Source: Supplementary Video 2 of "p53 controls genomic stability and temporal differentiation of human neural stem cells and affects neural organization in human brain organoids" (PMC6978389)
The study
The authors use shRNA to knock down p53 in human neuroepithelial stem (NES) cells derived from induced pluripotent stem cells, and examine their division, metabolism and differentiation into neurons. They also grow brain organoids from p53-knockdown stem cells.

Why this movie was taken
It is the knockdown half of a pair used to assess the activity of neuronal networks; the other movie shows control shRNA cells. Here NES1 cells (line AF22) carrying shp53-2 were differentiated for 15 days by withdrawing the growth factors EGF and FGF2, then loaded with the calcium dye Fluo-4, which is brighter when calcium rises. Single field, 512 by 512 pixels, shown in false colour (apparently black/blue low, green middle, red high; no key is given). Imaged at 37 °C; the methods state 3 frames per second for 20 min, and the legend gives video at 60 frames per second. About 500 of the file's 2000 frames are distinct, so the real time per frame is uncertain. No scale bar or clock.

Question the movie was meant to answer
What spontaneous calcium activity, if any, do p53-knockdown cells show after 15 days of differentiation, in which cells, and how is it timed between cells?

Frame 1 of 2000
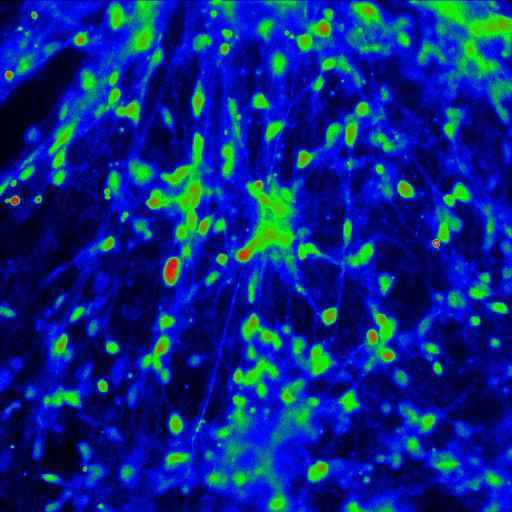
Fifteen days after EGF and FGF2 were withdrawn, these p53-knockdown neuroepithelial stem cells have organised into a mixed culture that looks at least partly neuronal. Small oval or tapered somata send out thin processes, some running straight for many cell lengths, and others gather in clusters, with fibres fanning out from a dense central aggregate and cells strung along bundles beside it. Shape alone cannot separate young neurons from remaining progenitors or glia-like cells, and no marker identifies them here.

Resting cells hold cytosolic calcium near 100 nM by pumping it out or into the ER. In neurons, depolarisation opens voltage-gated channels, so firing gives a fast rise and slower decay; progenitors and glia more often produce slow, store-released transients. Cells that rise together would suggest synaptic or gap-junction coupling, whereas scattered, unrelated rises would suggest immature, cell-autonomous activity. The recording tests which occurs.

For now this is only a baseline. Most somata have moderate Fluo-4 signal, and a few, including an oval cell beside the central aggregate and one at its edge, are much brighter. These could be mid-transient, but Fluo-4 is not ratiometric, so heavy dye loading, cell thickness or damaged cells with high calcium would look the same. The tiny, intense round bodies are probably dying cells or fragments. Only change over time can reveal activity.

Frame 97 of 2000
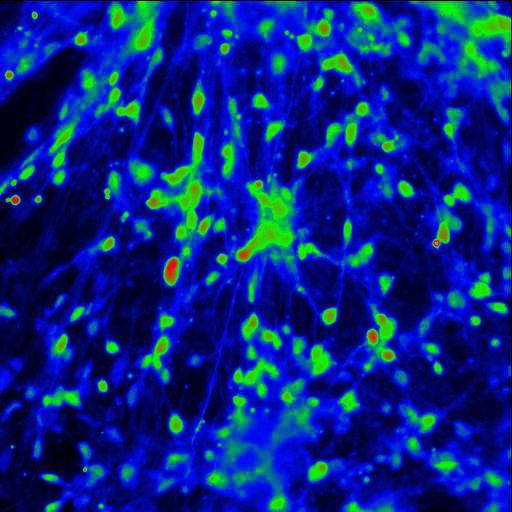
Individual cells are now producing spontaneous calcium transients, each on its own schedule. In the small cluster near the right edge, a soma rises abruptly early in the interval, then decays slowly and still keeps well over half of its rise at the end. Two somata above and to the right of the central aggregate rise next, followed by the cell touching the tiny intense body, which is still high. Their immediate neighbours do not follow, so most cells stay quiet and there is no sign of a shared burst or spreading wave. A few others, such as an elongated cell near the bottom left, start high and dim smoothly, as expected of cells recovering from earlier rises.

Fast rise and slower decay would suit calcium entry during firing, with pumps then clearing it, but store release could look similar at this uncertain time scale. The staggered timing favours cell-autonomous activity so far, though weak coupling remains possible. The very bright oval cell beside the aggregate has held steady, making a brief transient there unlikely; dye loading or sustained high calcium fits better.

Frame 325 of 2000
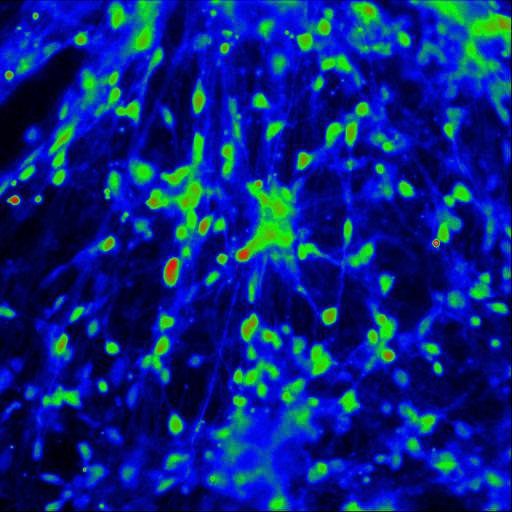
The p53-knockdown cells keep producing calcium transients in small, changing subsets. In the right-hand cluster, the active soma recovers gradually while its neighbours hold steady. Several somata along the upper-left strand rise next, and an elongated cell farther along follows, overlapping a brief rise in a lower-left cluster cell. Later, a nearly dark cell near the bottom, beside a brighter soma, flares in two steps and fades, and a thin process leaving it becomes faintly visible. The cell touching the tiny intense body recovers fully, then fires again late in the interval, so at least this cell can repeat its transient.

The right-hand soma takes well over ten seconds to recover fully, if each distinct frame is at least one acquisition at 3 per second. One action potential's Fluo-4 signal usually decays within a few seconds, so burst firing, store release or slow clearance is likelier. The upper-left sequence hints at local coupling, but one ordered sequence could be chance. No culture-wide burst appears, and the oval cell stays nearly steady. The brighter soma at the bottom dims continuously while its neighbour fires; dye loss from a damaged cell could do this, though a slow calcium fall is possible.

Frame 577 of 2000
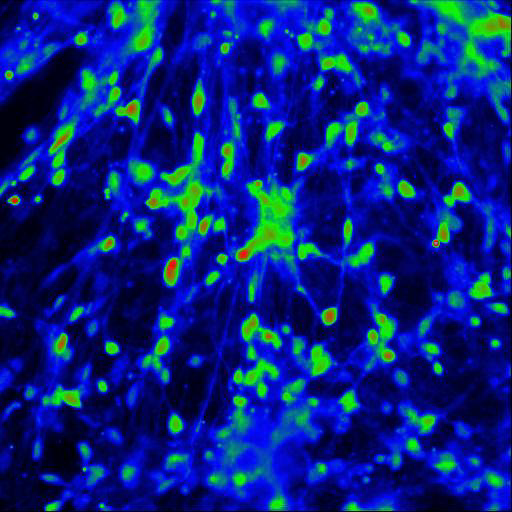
Some of the p53-knockdown cells are now firing calcium transients repeatedly, so the activity is recurrent within individual cells. The cell touching the tiny intense body rises again early, before its previous transient has cleared, returns to baseline, then rises once more near the end of the interval. It is therefore viable and able to clear calcium between events. If each distinct frame is one acquisition, its gaps range from about six seconds to about nineteen, so its timing is irregular.

Early on, a soma above and to the right of the aggregate rises just as a long thin process running from it brightens and then fades, which fits a depolarised neurite but does not prove firing. An oval soma nearby then gives a strong, abrupt rise and a slow recovery, followed by a cell left of the aggregate. The soma below the aggregate climbs gradually to a peak and then declines slowly over the rest of the interval, more like slow entry or release.

At the end, a soma near the right edge, the cell touching the tiny body and a third right-hand soma start to rise within a few seconds, and the oval soma to their left is just beginning, hinting at local coupling. Distant cells in the upper left and lower left rise too. Most cells stay quiet, with no culture-wide burst.

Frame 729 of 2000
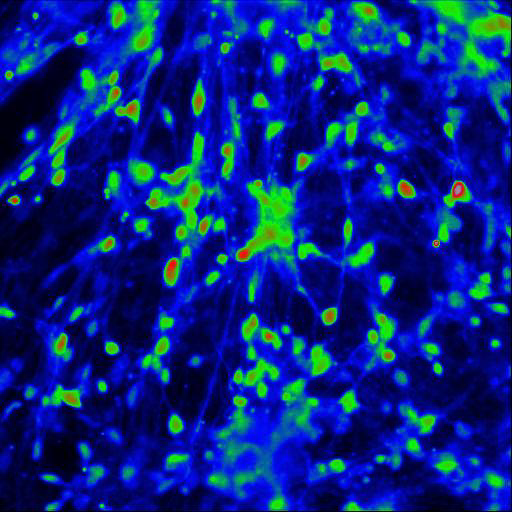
Two neighbouring right-hand somata are active over the same period, but with different time courses, so coordination between them is suggested rather than shown. The right soma begins first, by about one second if each distinct frame is one acquisition, and climbs in a ramp over several seconds; the left, oval soma jumps within a second and soon decays. The right stays raised while the left largely recovers, then the left fires twice more as the right creeps to a higher level. By the end the left is falling while the right is the brightest soma in the culture. A shared input or weak coupling could align the onsets, while each cell's own entry and clearance set the duration. Chance is still possible with so few events. The right cell's prolonged ramp suits sustained store release, slow entry or repeated firing before clearance is complete.

The cell touching the tiny intense body fires once more early in the interval and then recovers. Elsewhere, single cells act separately: an elongated cell left of the aggregate rises and falls midway, then a cell near the bottom flares and mostly fades. A triangular upper-left soma dips and then rises again, as the nearly dark cell near the bottom that flared earlier switches on once more. Most cells stay quiet, so any coordination remains local.

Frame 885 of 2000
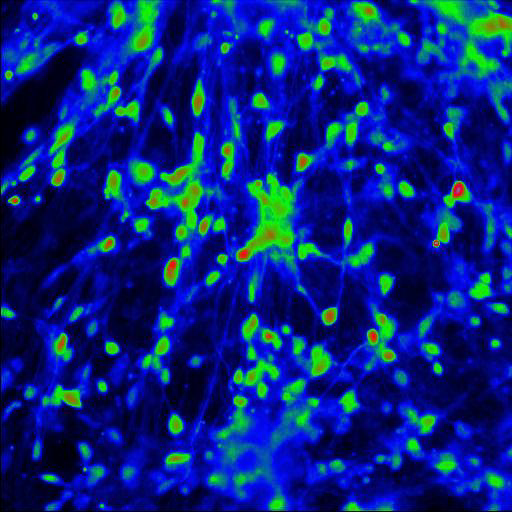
One small oval soma in the lower-right cluster now raises calcium together with a long thin process, as a round soma farther up did earlier, so neuron-like cells of this form are active in more than one place. The oval soma jumps midway through the interval, eases slightly, then climbs higher at the end, while the process becomes visible running several cell lengths away. Action potentials opening voltage-gated channels along both would explain this, and the second climb fits renewed firing before clearance is complete. A store-driven calcium wave could also spread into the process, and the sampling cannot show where the rise began. The somata touching this cell barely change, so its activity does not visibly recruit them yet.

The right-hand pair separates: the left soma settles to baseline while the right declines only slightly, so coupling, if present, does not hold them together. A previously dark cell at the top of the aggregate starts to rise late, over several seconds rather than in a jump. The cell touching the tiny intense body rises again modestly, the triangular upper-left soma recovers, and separate cells left of the aggregate and near the bottom switch on late, including the nearly dark bottom cell for a third time. Activity remains sparse and mostly asynchronous.

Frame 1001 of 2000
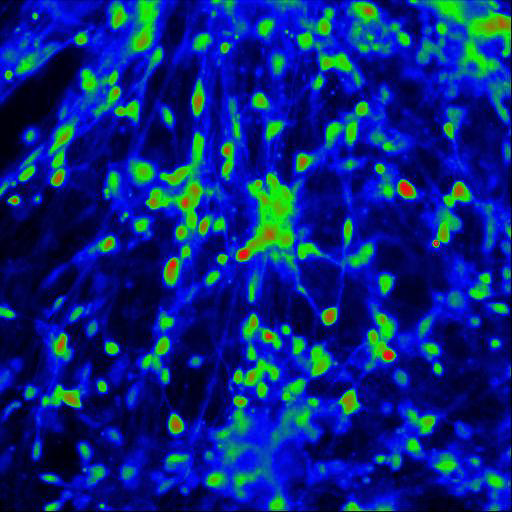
A second soma in the lower-right cluster now raises calcium, starting within a second or two of the oval soma's latest jump, so the earlier impression that this cell recruits no neighbours is less secure. The neighbour climbs in steps over about three seconds and holds a plateau, while the oval soma declines steadily and its process dims, as if clearance now outpaces entry. Synaptic drive or gap-junction coupling could link them, but the oval soma's earlier jump drew no such response and other cluster cells stay quiet, so coincidence is possible. The plateau suits burst firing or sustained store release better than one action potential.

The cell at the top of the central aggregate, dark until just before, completes one of the strongest rises so far and has recovered only about half way by the end. A soma near the bottom jumps midway and decays slowly. A star-shaped cell below the lower-right cluster climbs gradually, suggesting slower calcium handling. At the end, the left soma of the right-hand pair fires abruptly while its partner keeps recovering, which weakens the case for coupling between them, and the cell touching the tiny intense body rises yet again. No culture-wide burst appears.

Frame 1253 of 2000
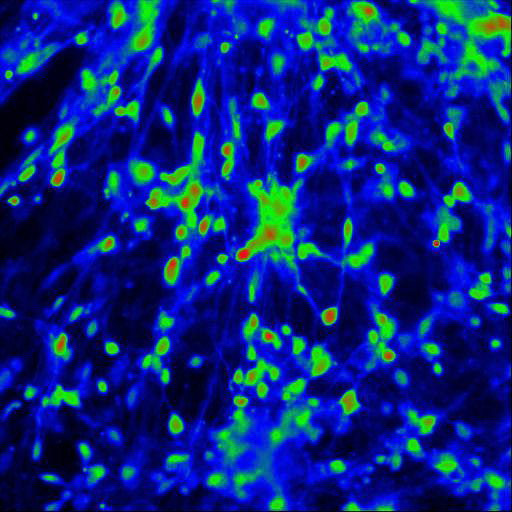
Several cells that were active are clearing calcium, but new transients keep starting elsewhere at about the earlier rate. The left soma of the right-hand pair fires a second time before it has recovered, then falls back by about midway, and its partner again does not follow. The lower-right cluster soma declines more slowly. Pumps and ER uptake would account for both, and the slower decline suggests lingering entry or weaker clearance. A lower-left soma, the cell at the top of the aggregate and one near the top of the culture also recover. The cell touching the tiny intense body does not simply recover: it fires several more times, often before the last rise has cleared.

Near the middle of the interval, a few cells close together toward the upper right switch on within a second or two of one another, a possible local event that does not spread across the culture. Other events look isolated. A cell within the diffuse layer below the central cells brightens briefly, an elongated cell near the bottom rises and subsides, and an elongated cell above and left of the aggregate and its process brighten modestly. The nearly dark cell near the bottom fires again only at the end. Activity stays sparse and mostly asynchronous.

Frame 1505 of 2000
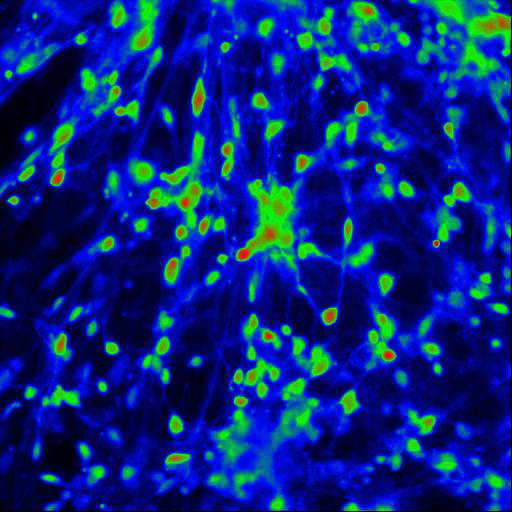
Cells that had already recovered are firing again, so recurrent activity now extends to several parts of the culture. In the lower-right cluster, the soma that was still clearing calcium climbs early without the oval soma touching it, then eases back to about where it started. Midway the oval soma jumps, and within about one second, if each distinct frame is one acquisition, this neighbour rises again and then stays high as the oval soma recovers. The oval soma again leads, as it did before, so excitation from one to the other or a shared input is possible, although the neighbour can also rise alone.

A round soma above and to the right of the aggregate fires three times in the second half, partly recovering between events, and each time a long thin process running from it lights up. Repeated paired rises of soma and process fit firing in a neuron-like cell, though a store-driven wave could do the same.

The left soma of the right-hand pair also fires shortly before the oval cell and recovers, without its partner. An elongated cell above and left of the aggregate steps up around midway and then eases only slightly. The elongated bottom cell reactivates near the end. Most cells stay quiet.

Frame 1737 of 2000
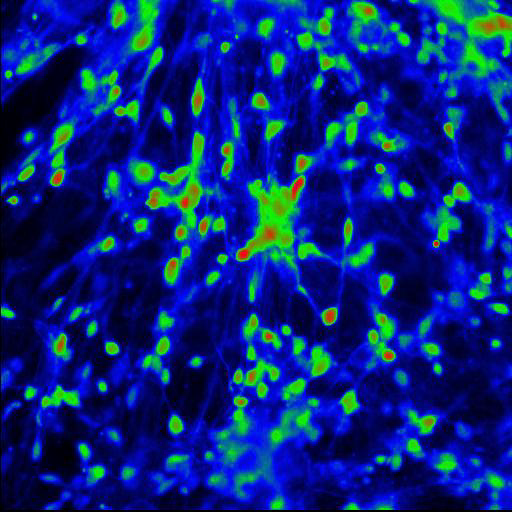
A previously quiet elongated cell at the upper-right edge of the central aggregate now produces one of the strongest rises so far, showing that cells can still join the active set late in the recording. It climbs from a dim resting level to its peak in the second half, within one to two seconds if each distinct frame is one acquisition, then sags briefly, rises again and stays high to the end. Abrupt entry followed by a sagging and renewed plateau suits repeated burst firing before clearance is complete, or sustained store release. The soma just beyond its tip and the adjoining aggregate barely change, so strong local recruitment is not evident.

Other cells change separately. The round soma above and to the right of the aggregate and the elongated bottom cell recover early, while a cell left of the aggregate rises briefly. A soma farther right of the round one then switches on and stays raised. Close to the time the edge cell fires, the oval soma in the lower-right cluster fires again, but its neighbour, already on a high plateau, shows no further rise and eases only late. The nearly dark bottom cell also fires about then. Activity remains sparse and mostly asynchronous, with no culture-wide burst.

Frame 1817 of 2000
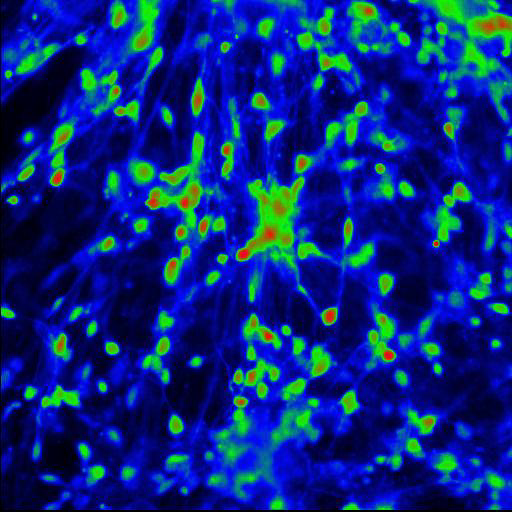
The elongated cell at the upper-right edge of the aggregate now begins to clear the calcium it had just raised, so its strong event is at least partly reversible. Its signal holds near its peak at first, then falls steadily to about the level of the adjoining aggregate, which is still well above the dim level it rested at before firing; only about half of the rise has been removed. If each distinct frame is one acquisition, this decline takes several seconds, much slower than the rise. That asymmetry fits entry or release weakening while pumps and ER uptake work back toward baseline, though the sampling cannot separate a burst of firing from store release.

Early in the interval, four or so cells close together toward the upper right rise within about two seconds of one another, while two spots in the lower left rise independently. Some of the upper-right cells also rose close together once before, so shared input or local coupling is plausible there, but two episodes could be chance. They do not draw in the rest of the culture. A soma in the cluster below the aggregate climbs at the end, a cell near the top of the culture fires, and a soma above the aggregate dims. Nothing near the recovering edge cell follows it in sequence. Activity stays sparse and mostly asynchronous.

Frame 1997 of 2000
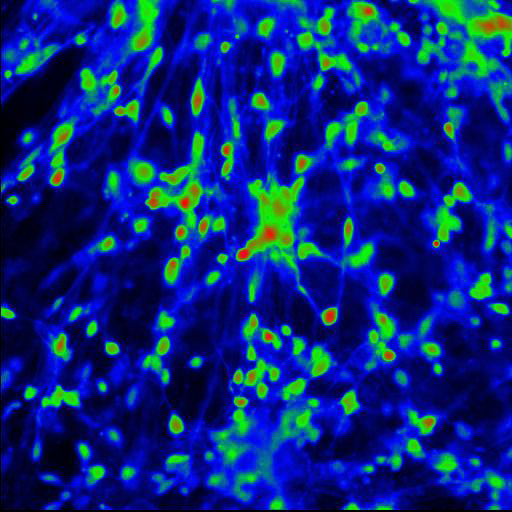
Recurrent firing continues to the end. The elongated cell at the upper-right edge of the aggregate rises twice more, each time less strongly than at first and from a level still well above its rest, and it is only partly recovered in the final frame. It can therefore be re-excited before clearance is complete, again without visibly recruiting the adjoining aggregate. Early in the interval, the left soma of the right-hand pair jumps and decays more slowly, as expected if entry or release stops before pumps finish clearing calcium; its partner stays flat, as it has for every firing since the first episode.

Near the bottom, an elongated cell fires and the rounded soma above it follows a second or so later, with a thin process on the rounded soma lighting up. Weak coupling could explain this, but the two fired separately before, so coincidence is as likely. The nearly dark cell farther along the bottom fires twice more, and the soma near the right edge that rose at the start switches on again near the end, while the lower-right cluster soma slowly eases.

Over the whole recording, these p53-knockdown cells show sparse, repeated, mostly asynchronous transients, several involving processes, with no culture-wide burst. That suits immature neuron-like activity with at most local coordination. Mechanism and cell identity would need channel blockers and markers.

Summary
Fluo-4 reports cytosolic calcium, which cells keep low by pumping it out or into the ER until entry or store release raises it. In this mixed, partly neuron-like culture, about a third of the roughly 270 to 300 bright cell positions gave at least one abrupt rise, and most of the active ones repeated, at irregular gaps. Transients began before frame 97. The cell touching the tiny intense body fired at least thirteen times, first repeating near 261. A right-hand pair was active together around 565–729; afterwards the left soma fired alone near 1001, 1389 and 1821. A lower-right oval soma brightened with its process by 885, its neighbour rose by 921, and both reactivated near 1413. A round soma and its process fired together near 369 and again in a series from 1365 to 1485. An elongated cell at the aggregate's edge rose strongly at about 1637, partly cleared by 1817, then rose twice more and never returned to rest. Most events rose within about a second and took roughly three seconds to fall by half, if each distinct frame is one acquisition at 3 per second; a few ramped or plateaued. On that basis the movie covers nearly three minutes; subsampling would make it longer.

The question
The movie largely answers it. It clearly shows sparse, recurrent spontaneous transients in single cells, along strands, in small clusters and at the aggregate's edge. Soma-and-process rises (369, 833–885, 1365–1505, 1929) look neuron-like, but no marker identifies the cells; in earlier work these stem cells became about 90% neurons and 10% astrocytes after four weeks [PMC3260177]. Timing is mostly asynchronous. No more than about seven of 93 active cells ever started together, which is what independently timed cells would give; distant cells coincided at the chance rate, and close neighbours at most slightly above it. No culture-wide burst was seen. In other human stem-cell-derived networks, activity before three weeks was also mainly asynchronous, with tight synchrony only from three weeks on [PMC5845705]. The paired control field is much quieter: about 31 of 336 bright positions gave abrupt rises, against 95 of 296 here, with some slow rises as well. This fits earlier or greater excitability after p53 knockdown, but one field of each, differing in cell density and possibly in dye loading and display, cannot establish it. Action potentials and synapses cannot be judged without blockers.

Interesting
First, resting signals drift in opposite directions without any shift of the field. The aggregate's core and the soma on a fibre to its lower right brighten steadily, the bright oval cell beside the aggregate slowly dims, and a bright soma at the bottom fades almost to background while the cell touching it keeps firing. Uniform bleaching cannot raise some cells and lower others; dye leak from damaged cells, slow calcium change or local focus could. A ratiometric dye and a viability stain would test this.

Second, the lower-right oval soma twice jumped just before its neighbour (881 and 1413), with a lag of about a second or less. That would suit excitation from one to the other, but the oval soma fired other times without a response and the neighbour rose alone near 1261–1293. Several upper-right cells also rose close together near 1137 and 1745. These are candidates for weak local coupling, not proof; faster imaging, gap-junction and receptor blockers and paired recording would help.

Third, the aggregate-edge cell fires repeatedly without visibly recruiting adjoining cells. I am confident of the repeats, moderately of the isolation, since the dense aggregate could hide small responses. It may be intrinsically excitable but poorly connected; tetrodotoxin, thapsigargin and later neuronal and progenitor staining would test this.

